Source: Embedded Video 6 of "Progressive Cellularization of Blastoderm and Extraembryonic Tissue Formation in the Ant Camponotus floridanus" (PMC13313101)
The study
The authors film early embryos of the carpenter ant Camponotus floridanus to see how the blastoderm becomes cellular and how the extraembryonic tissues (amnion, serosa, trophocytes) form and behave. The eggs also carry bacteria.

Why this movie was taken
It follows one embryo from the ventral side (labelled "ventral view"). The embryo was injected while syncytial with LifeAct-mCherry protein, which labels F-actin (grey), including cortical actin at cell outlines. Confocal, 20X, 30-40 z-sections at 2 µm steps, one time point every 10 min at about 20°C. The printed clock runs from 00:00 to 59:50, read as hours:minutes. Single panel; anterior is left in the paper's figures, presumably here too. No scale bar is visible. A faint yellow mark at the right edge of the last frame may be an added annotation; its meaning is not stated.

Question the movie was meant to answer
How do the cells and extraembryonic tissue, particularly the serosa, look and behave on the ventral side over time?

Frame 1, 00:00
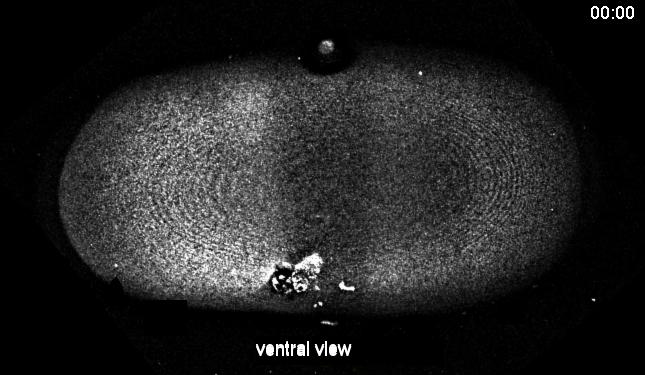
The ant egg begins as one shared cytoplasm in which nuclei divide without making cells. In insects generally, those nuclei reach the surface, and membrane backed by F-actin then grows in around each one to form the blastoderm. Part of that sheet becomes the embryo, while the rest becomes extraembryonic tissue, including the serosa, which in many insects spreads as a thin epithelium over embryo and yolk. In *Camponotus* the egg also carries bacteria, which this probe does not label. LifeAct-mCherry binds F-actin, so it should reveal when cortical actin gathers into cell outlines, and then how the ventral cells change shape, move or become covered.

At present the ventral surface shows no resolvable cells: the probe gives a fine, diffuse grain from pole to pole, without a polygonal network or nucleus-centred actin caps. That fits a syncytial egg, although unbound LifeAct could mask a weak cortex. The very bright clump at the egg's margin is probably aggregated or leaked protein at the injection site. The presumed anterior half is brighter, perhaps because the probe has spread unevenly, so it is not yet evidence of regional actin differences. The concentric rings come from stacking optical sections through a curved surface, not from actin bands.

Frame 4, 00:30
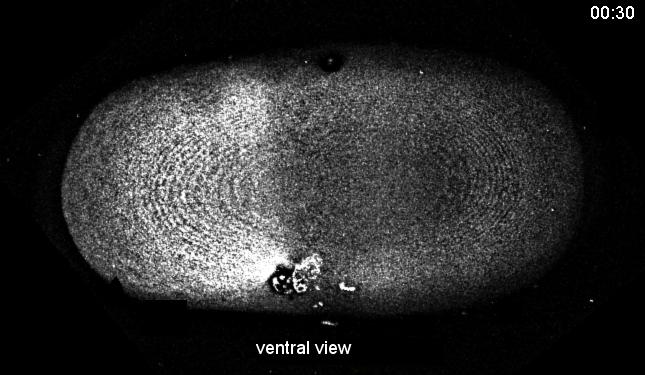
The egg is still syncytial as far as this probe can show, but LifeAct is becoming more concentrated near the surface of the presumed anterior half. The signal there rises at each time point, most strongly beside the injection-site clump, while the posterior half changes much less. The simplest reading is that injected protein is still spreading through the shared cytoplasm and binding cortical actin, with most remaining near where it entered. Real actin assembly could add to the rise, but the gradient centred on the clump argues against a purely developmental pattern. The straight mid-egg edge may be partly a seam between image tiles.

In the anterior half the grain has also coarsened into small bright and dark patches. These could be the first cortical actin gathering around surface nuclei, but they overlap the sectioning rings and could simply reflect stronger signal. No closed cell outlines, furrows or tissue movements are visible yet.

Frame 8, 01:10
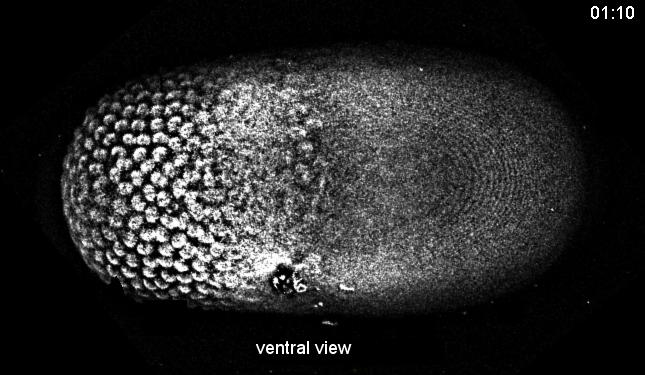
The anterior surface is breaking up from a smooth cortex into a close-packed field of rounded, actin-rich domes, probably one above each nucleus that has reached the periphery. Domes emerge first around the presumed anterior pole by about 00:50. Over the next 20 minutes they sharpen and extend posteriorly, with a few near mid-egg by 01:10, while the posterior half stays smooth. Nuclear arrival or a nuclear-cycle wave running from the anterior could produce this order.

LifeAct fills the domes, and the gaps between them are dark. That resembles the actin caps and surface bulges of other syncytial insect blastoderms more than a network of bright furrows, so these need not be closed cells.

The best-formed domes lie away from the injection clump, so probe spread alone no longer explains the anterior pattern; the coarse patches at 00:30 may have been their precursors. Uneven labelling could still hide weaker caps farther back.

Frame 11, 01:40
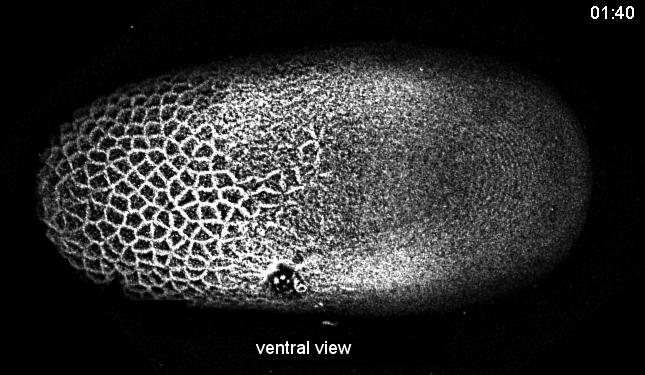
The anterior surface switches from actin-filled domes to a network of actin-rich borders, so each peripheral territory is now outlined from its neighbours. By 01:20 the domes have broadened and pressed together; at 01:30 LifeAct begins to collect at their rims, and by 01:40 it marks sharp polygons with dim centres. The polygons are about as closely spaced as the domes, so the existing territories have probably been partitioned rather than doubled. In *Drosophila*, expanding actin caps meet and furrow membrane forms between them. Something similar is likely here, but surface outlines cannot separate temporary mitotic furrows from permanent cellularization: only the former should dissolve back into caps.

The pattern still lags posteriorly: mid-egg has only broken outlines, and the posterior half remains smooth.

Between 01:20 and 01:40 the anterior pole also pushes outward by about 3% of egg length, mostly in the first ten minutes, and the posterior end by about 1%. The egg contents lengthen at both ends, perhaps as cortical tension changes and they press into space beneath the shell.

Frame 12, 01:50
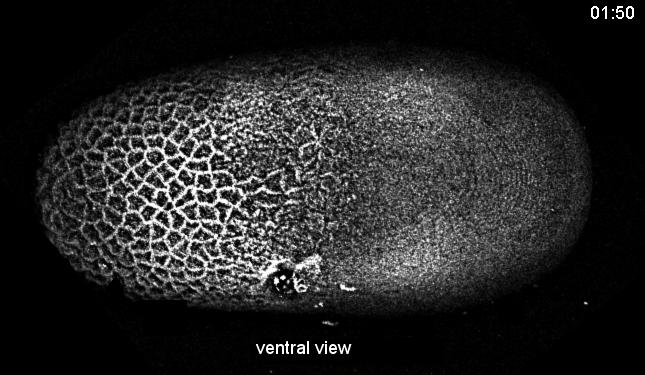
The anterior partitions persist while the patterning of cortical actin creeps past mid-egg. Many of the same polygons and junctions can be recognised from 01:40, without obvious new walls across them, so these territories have neither been subdivided nor rearranged much. Just behind them, thin, incomplete LifeAct arcs now sketch further outlines, roughly one or two territories farther back. This supports a front moving posteriorly, probably following the timing of nuclear arrival or the nuclear cycle. The posterior half still lacks outlines.

Around the anterior pole, the first region to form domes, the borders have become dimmer and less crisp against their interiors. This may be the first sign that furrows there are disassembling, as temporary mitotic furrows would, but one time point cannot exclude a small focus change or signal loss.

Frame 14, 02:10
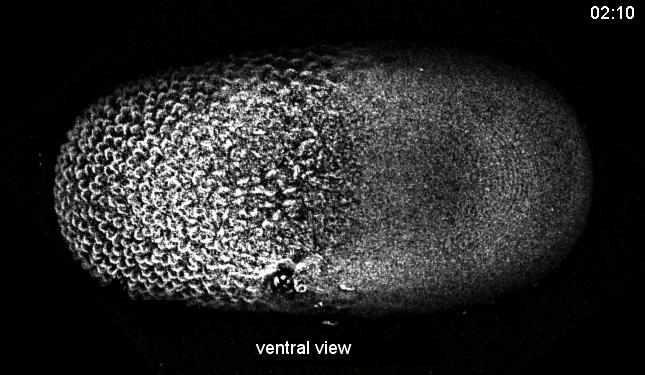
The anterior partitions were temporary: within 20 minutes the polygon network comes apart and actin returns to caps, so the 01:40 borders were probably mitotic furrows rather than the start of permanent cellularization. At 02:00 borders around the anterior pole are already breaking into arcs while remnants persist farther back; by 02:10 small rounded domes, many edged by actin crescents, cover the anterior surface. The fading at the pole at 01:50 was therefore probably real disassembly, starting where domes first appeared.

The new domes look smaller and more tightly packed than the polygons, as expected if nuclei divided and each daughter organised its own cap, though nuclei are unlabelled. Near mid-egg, arcs become short, thick plaques, and patterned cortex reaches slightly farther back; the posterior half remains smooth.

The anterior pole also draws back, reversing its earlier bulge while the posterior end stays put. This suggests cortical tension changing with the nuclear cycle rather than a one-way relaxation.

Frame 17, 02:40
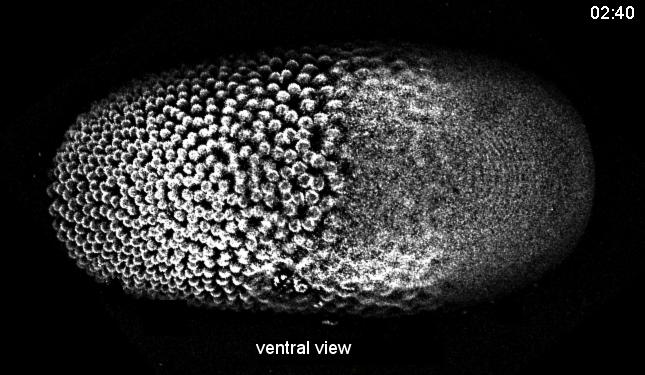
Anterior territories are rebuilding their caps for another round, which fits a repeating nuclear cycle. The small crescents of 02:10 round up into discrete domes separated by dark gaps by 02:30. The short plaques near mid-egg follow, resolving into separate caps, many with actin-rich rims and dim centres by 02:40. The caps have not merged into a continuous polygon network, so those rims may be the start of another move of actin to cap edges, as at 01:30.

Caps are smaller and closer together toward the anterior pole than near mid-egg. Probably the anterior nuclei have divided once more, or are further through their cycle, though foreshortening exaggerates the difference.

Behind mid-egg, actin now gathers into faint patches and low domes, farther posteriorly along both flanks than along the ventral midline, so the front is curved. The abrupt mid-egg edge may be sharpened by a tile seam. The posterior end remains smooth.

The anterior pole hardly moves this time, by well under 1% of egg length, so a bulge does not clearly accompany every round of caps.

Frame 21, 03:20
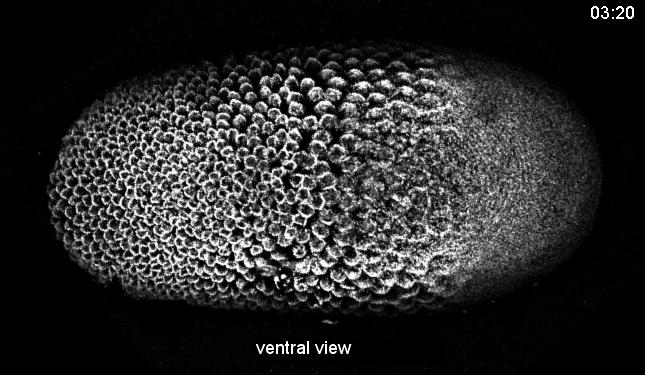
The anterior territories are again moving actin from cap centres to their edges, entering a second round of partitioning. Caps broaden and become rings by 03:00, and by 03:20 neighbouring rings meet in a mostly continuous network of small polygons. Near mid-egg, the rings are larger and touch in chains, with dark gaps between them. Fewer nuclear divisions there would explain this wider spacing, but nuclei are not labelled.

This round is slower: rims appeared by 02:40 and are still joining 40 minutes later, whereas the first round went from rims to sharp polygons in about 10 minutes. In *Drosophila*, late syncytial cycles also lengthen before cellularization, but only persistence of these borders would show that they are permanent.

Behind mid-egg, the flank patches become distinct domes, while the ventral midline trails with irregular clumps. The patterned cortex thus continues to spread posteriorly, still leading along the flanks. The posterior end remains smooth, and neither pole shifts by more than about 1% of egg length, so this partitioning proceeds without the marked lengthening of the first round.

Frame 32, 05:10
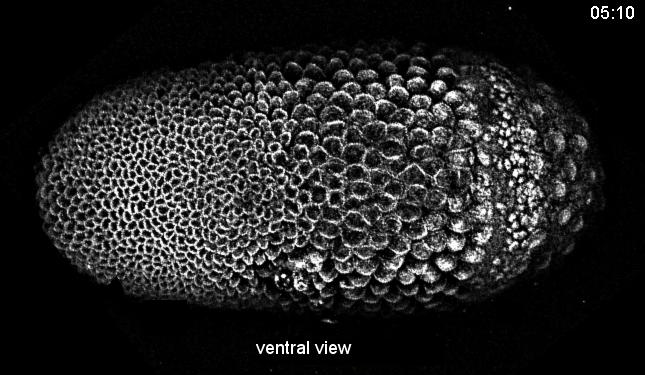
The anterior partitions have now outlasted the first set by far, so this round probably marks the start of true cellularization. The first network broke down within about 30 minutes; this one closes its remaining gaps and sharpens over nearly two hours without returning to caps, though surface outlines cannot show whether the cells are sealed basally.

Behind mid-egg, the ventral midline catches up with the flanks: clumps become broad domes by 04:00, then gain actin-rich rims that join into large polygons. These territories never visibly re-divide, so they probably had fewer nuclear cycles at the surface, leaving large posterior and small anterior territories.

The posterior cortex is no longer smooth. It coarsens around 04:00, and by 04:50 a band of small, bright bodies fills it, with larger domes at the pole by 05:10. Most bodies are much smaller than the domes and have no actin-poor centre, so they are more likely cortical actin clumps or protrusions than cells. LifeAct alone cannot say whether the band marks germline or bacteria. Meanwhile the anterior pole gradually extends outward without retracting, unlike in the earlier cycle.

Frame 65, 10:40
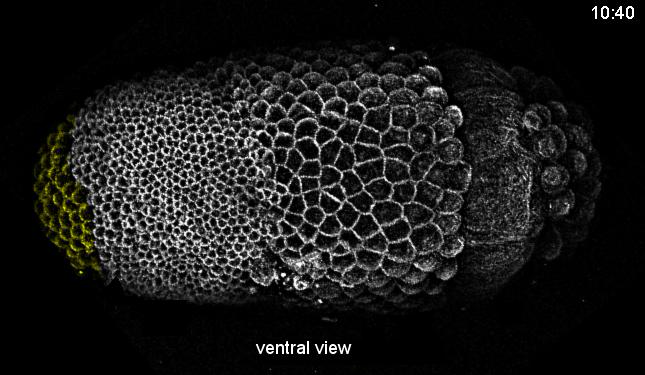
The blastoderm is now divided into stable cell territories. Anterior and mid-egg partitions persist throughout, strengthening the case for true cellularization. By 07:00–08:00 the large mid-egg domes flatten against each other into straight-sided polygons, as expected if actomyosin-backed junctions tighten. They meet the small anterior cells along a sharper boundary.

The posterior band goes the other way. Its actin-rich bodies elongate and mesh together around 07:00 and mostly vanish by 08:50, leaving a dim, finely striated surface between the large cells and the rounded polar cells. This belt is probably made of a few giant cells rather than cell-free cortex: by 10:40 thin actin lines cross it from front to back, far apart, and in the companion lateral view with the same clock it divides by about 08:30 into broad domes that meet at bright actin borders. The bodies may therefore be cortical actin that is used up or dismantled as these giant territories are enclosed.

From 09:50 the authors' overlay singles out a cap of anterior-pole cells, probably presumptive serosa, though its meaning is unstated. LifeAct shows no spreading there yet.

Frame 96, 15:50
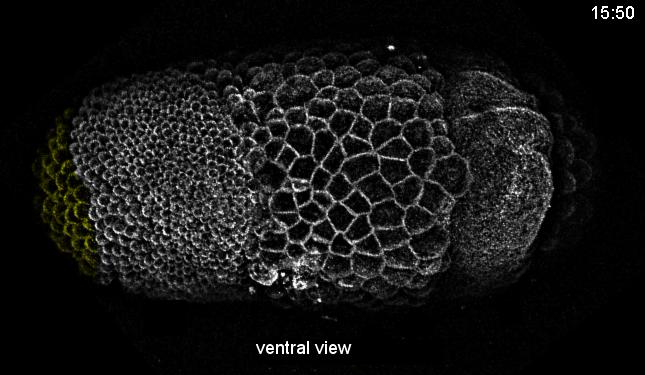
The blastoderm's regions now diverge in shape while their cell outlines persist. Anterior cells crowd together: their apical outlines narrow, most clearly beside the large cells, and the boundary shifts slightly anteriorly. Probably they are becoming taller and condensing into an embryonic primordium, although their LifeAct borders also dim and turn patchy, which makes widths harder to judge. The large mid-egg cells keep straight, actin-rich junctions, but a few near the boundary shrink at the surface: two neighbours narrow from polygons at 12:50 to a brightly rimmed slit by 15:50. That looks like apical constriction, perhaps as they sink inward, rather than division.

The posterior band changes most. Its striated surface swells into a smooth, granular bulge that expands toward the pole, while a bright actin line, clear by 11:50, runs from front to back across it. The line is probably a border between two giant cells, so the bulge is better read as swelling giant cells than as loose yolk. The rounded polar cells fade from this view; in the companion dorsal view rounded cells still cover the posterior end, so they are probably displaced or left out of focus on the ventral side rather than lost.

The highlighted anterior cap stays put, with no serosal spreading yet.

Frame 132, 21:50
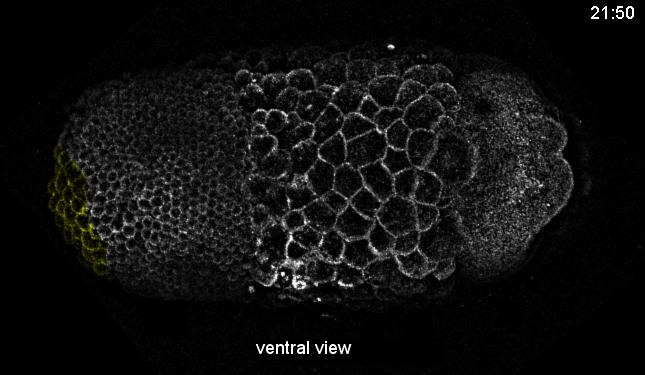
The embryo's anterior sheet becomes more epithelial: its domed cells flatten into a finer, close-fitting mosaic, so much of the earlier patchiness probably reflected curved cell tops. LifeAct dims across most of it, through reduced apical actin, probe loss or tissue sinking below focus. Cells stay tiny beside the large-cell field but form wider, clearer polygons next to the highlighted anterior cap, hinting that anterior cells are starting to diverge.

That cap does not spread. It shifts toward one flank and slightly posteriorly as the anterior pole draws back, more like local tissue displacement than serosal migration.

The large mid-egg cells remain an intact, slowly adjusting sheet. Those facing the small cells round up, perhaps as the two populations loosen contact, though a tile seam could exaggerate the straight border.

The posterior bulge keeps pushing poleward as the polar cells almost disappear from this view. The actin line across it fades after about 19:00 and its edge becomes two lobes parted by a notch, as if giant cells were rounding up against each other. The shared border has probably passed below the imaged surface, though fusion cannot be excluded.

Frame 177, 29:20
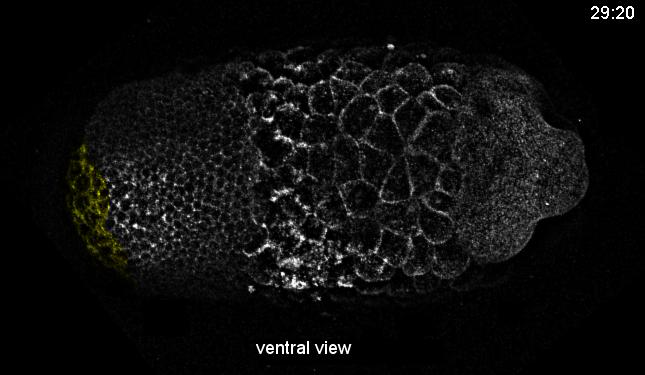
The large mid-egg cells are starting to lose their orderly junctions, from their anterior edge and one flank inward. By about 26:50 LifeAct breaks into bright clumps between the cells facing the small-cell sheet. By 29:20 outlines there are fragmentary, and a granular patch widens from the persistently bright flank. Farther back the polygons survive, with thinner, dimmer borders. Junctional actin may be condensing as contacts loosen, which supports the rounding seen at 21:50, but local injection damage or probe aggregation could contribute.

Beside the highlighted cap, the embryonic sheet's wider cells gain bright actin spots from about 28:00, perhaps apical contraction or junction remodelling. The cap's own outlines become an irregular mesh, and it shifts posteriorly with the retracting anterior pole. Presumptive serosa is therefore changing shape or folding, without clear spreading.

The posterior mass merges its terminal lobes into a single smooth knob that pushes poleward by about 3% of egg length. No border is visible within it, so giant cells may have fused or pressed together below the surface as the egg contents shift posteriorly with the withdrawing anterior end.

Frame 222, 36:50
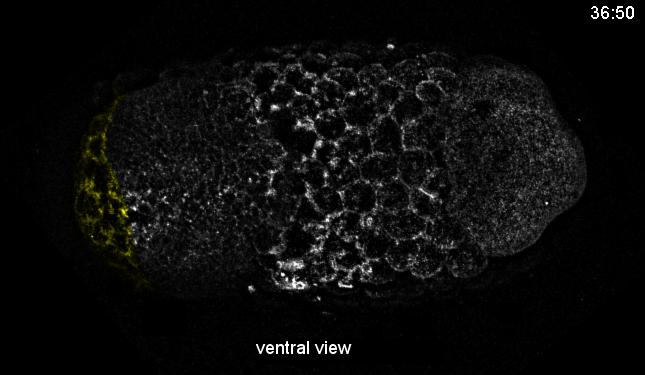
The highlighted anterior cells, probably presumptive serosa, now begin to extend as a tissue. Their mesh widens and, mostly after about 34:20, stretches around the anterior end toward the flank it had left uncovered, while its posterior edge advances only slightly. Cell flattening probably contributes, although some cells could be rolling into view.

Behind it, the embryonic sheet's mosaic fades to a fine grain. It may be sinking or being covered, but probe loss or defocus is also possible. Its straight border with the large cells breaks up from about 33:00: fine-textured tissue bulges posteriorly near the midline, while rounded large cells remain farther forward along one flank. The embryonic sheet may be pushing over or between them.

The large cells lose long, straight junctions progressively backward and become smaller, rounder outlines. Loosening spreads beyond the bright flank, so local damage alone is unlikely.

The posterior knob broadens and merges into its shoulders while the tip stays put, so the poleward push described at 29:20 has stopped.

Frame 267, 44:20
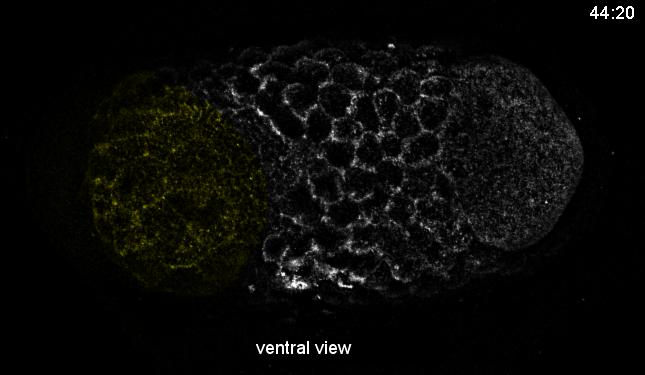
The presumptive serosa now spreads clearly over the embryo. Its edge barely advances until a lobe leads near one side around 39:20. The rest of the front catches up, and most of the advance comes after 40:40 at a quickening pace, until the sheet covers nearly all the visible anterior embryo. The edge becomes smooth and convex even as the anterior pole draws back slightly, so passive displacement alone is unlikely. The coarse actin mesh thins to faint outlines and fine spots, suggesting that cells flatten and widen. No bright actin cable marks the edge, unlike the cable that helps close the serosa in *Tribolium*. The embryonic tissue probably persists beneath, hidden rather than lost.

The large cells re-form clearer, closed outlines by about 41:50, so the junctional loosening described at 36:50 was at least partly remodelling rather than continuing breakdown. Toward the embryo, they hold forward along both flanks, one with a bright, near-continuous actin border, while fine-textured tissue occupies the midline gap, supporting intrusion over or between them.

The posterior mass smooths into a blunt cone, without cell outlines.

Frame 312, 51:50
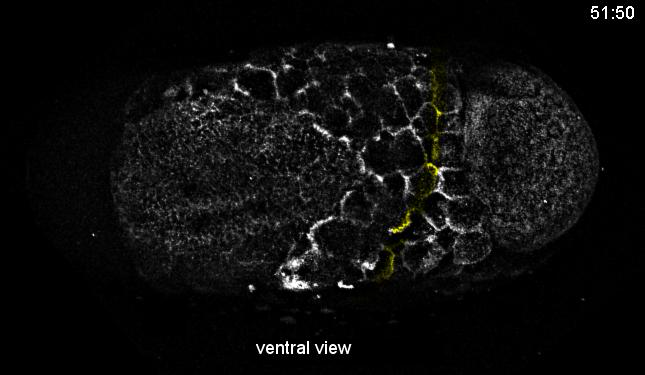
The presumptive serosa first stalls at the embryo's posterior border, then crosses it and migrates over the large cells. From 44:20 to about 46:40 its marked edge gains only about 3% of egg length, after gaining about 10% in the preceding hour and a half. It may be held by attachment to the tissue below: serosal spreading also pauses in the fly *Megaselia*, until the serosa detaches from the yolk sac (PMC6231767). From 47:10 the authors mark only the leading edge, so the jump onto the large cells then may partly reflect the new marking. The front next covers about 4% of egg length per hour and nears the posterior mass by 51:50. One flank keeps the lead, the front growing more oblique until about 51:30; then the lagging flank, beside the bright clump where injection damage may slow it, begins to catch up. Cell outlines remain visible behind the edge, so the sheet is probably thin. The front shows short, bright actin stretches but no continuous cable.

The large cells also move. Along one flank they extend forward beside the embryo by roughly 15% of egg length between 42:40 and 47:50, so the embryo's fine-textured midline tongue probably reflects large cells passing around it as well as its own extension. Thick actin borders develop along that contact.

A furrow sharpens between the large cells and the posterior mass, whose near edge begins to gain LifeAct.

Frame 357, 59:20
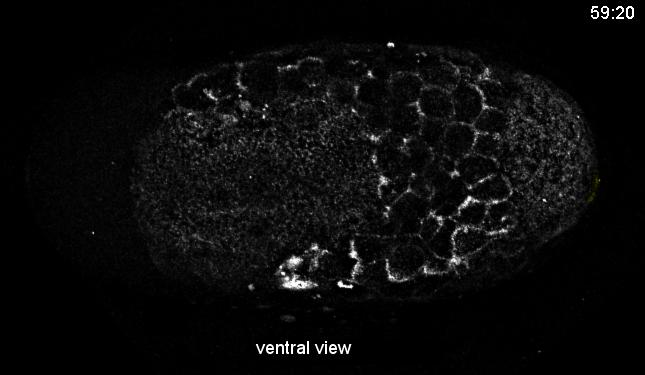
The presumptive serosa completes its ventral sweep and is closing over the posterior pole. The leading flank reaches the furrow first and the front slows there, to about 2% of egg length per hour between 53:10 and 54:30, while the lagging flank catches up and the edge straightens by about 54:10. It then crosses the posterior mass at about 5% per hour, and by 59:20 only a small marked stretch remains at the pole. Final closure, if it happens, lies out of view.

At the furrow, the mass is pinched into a neck. A broad LifeAct band builds along its near rim before the front arrives, then from about 53:50 front and band form one nearly unbroken line, brightest near 55:20. The companion ventral recording without the authors' marking shows the same line, so it is real. Its sharp constriction of the mass suggests a contractile edge, like the actomyosin cable that lines the closing serosal rim in *Tribolium* (PMC7645651), though LifeAct reports neither myosin nor tension, and the first actin may belong to the mass rather than the serosa.

As the front passes, the neck disappears and the large cells shift posteriorly, perhaps as the enclosing serosa compresses the egg contents. The embryonic tongue broadens into a blunt edge, consistent with continued posterior expansion beneath the serosa.

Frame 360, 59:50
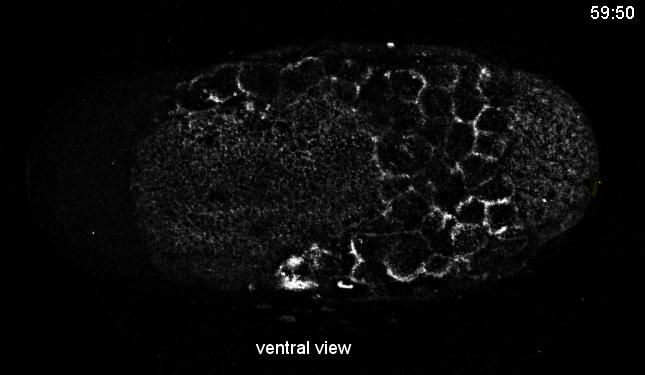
The serosa has nearly finished its visible sweep, and its remaining edge is slipping around the posterior pole. The authors' marking there shrinks by about half but does not disappear, so the movie ends without showing whether the sheet seals. A closing ring, pulled by the actin-rich edge described earlier, remains plausible but out of sight.

Beneath it, the large cells stay active rather than settling into a fixed sheet. Around the cells bordering the posterior mass, LifeAct redistributes between neighbouring junctions at each time point: short, thick stretches brighten, shift and frame new angular outlines, while the cells roughly keep their places. Junctions under changing tension could do this, although small shifts in depth would also alter which borders appear. Some faint, long lines crossing the large cells are probably borders of the thin serosal cells above.

The embryonic tissue's posterior edge does not advance measurably, and the posterior mass remains granular without visible internal borders, so the broadening reported at 59:20 does not visibly continue over these last 30 minutes.

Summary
The ant egg builds its blastoderm from a shared cytoplasm, using cortical actin to divide the surface into territories. LifeAct shows anterior domes by 00:50–01:10 and polygonal partitions by 01:40. The partitions dissolve by 02:10, as temporary mitotic furrows would. A second set forms from about 03:20 and persists, so it probably marks cellularization. Patterning spreads posteriorly and leaves small anterior cells, large mid-egg cells and rounded polar cells. A band before the pole loses its actin-rich bodies by 08:50 and swells into a smooth mass, probably a few giant cells: companion lateral views show broad domes meeting at actin borders there. The anterior sheet condenses into a probable embryonic primordium while the cap beyond it, marked from 09:50 and presumably serosa, stays put. From about 34:20 the cap extends around the anterior end. It covers most of the visible embryo by 44:20, stalls for about two hours, crosses the large cells by 51:50 and nears the posterior pole by 59:20. Meanwhile the embryo's tissue extends posteriorly and large cells move forward along one flank.

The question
The movie answers partly. If the authors' overlay marks serosa, that tissue begins as a cap of domed, actin-outlined anterior cells (09:50), becomes an irregular mesh (29:20–36:50), then spreads posteriorly as a thin, faintly outlined sheet. Its advance is uneven: it stalls at the embryo's border (44:20–46:40), slows at the furrow (53:10–54:30) and crosses the posterior mass with a bright, nearly continuous actin edge. By 59:50 only a small marked stretch remains at the pole. A companion dorsal view with the same clock suggests that closure is still far off on that side: an arrowhead, apparently following the same front, is near mid-egg around 61:50 and near the posterior end at 72:50. The spread is clear. Serosal identity, cell shapes and driving force are not, because the sheet is dim, LifeAct is not tissue-specific, and the overlay is hand-drawn.

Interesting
1. The serosal front slows at the furrow, then advances with a bright edge that pinches the posterior mass. It may switch from crawling and flattening to cable-driven closure. Confidence is high that the actin line is real, because it appears in the recording without the overlay, and low to moderate that it pulls. Image myosin, and cut the edge with a laser: recoil would show tension.

2. Embryonic tissue forms a midline tongue among the large cells, whose junctions loosen and re-form around it (33:00–51:50), while large cells move forward along one flank. The embryo may push in, or the large cells may migrate around it. Confidence is high that the two shift relative to each other, low on which drives it. Test with optical cross-sections, a membrane marker and photoconverted cells.

3. Posterior actin-rich bodies appear by 04:50 and vanish by 08:50, as giant cells probably take shape there. They may supply actin or membrane for enclosing unusually large territories. Confidence is high that they disappear, moderate that giant cells follow, low on any link between the two. Test with live nuclear and membrane labels, plus *vasa* and bacterial in situ hybridization on timed eggs to ask whether the giant cells hold germline or bacteria.

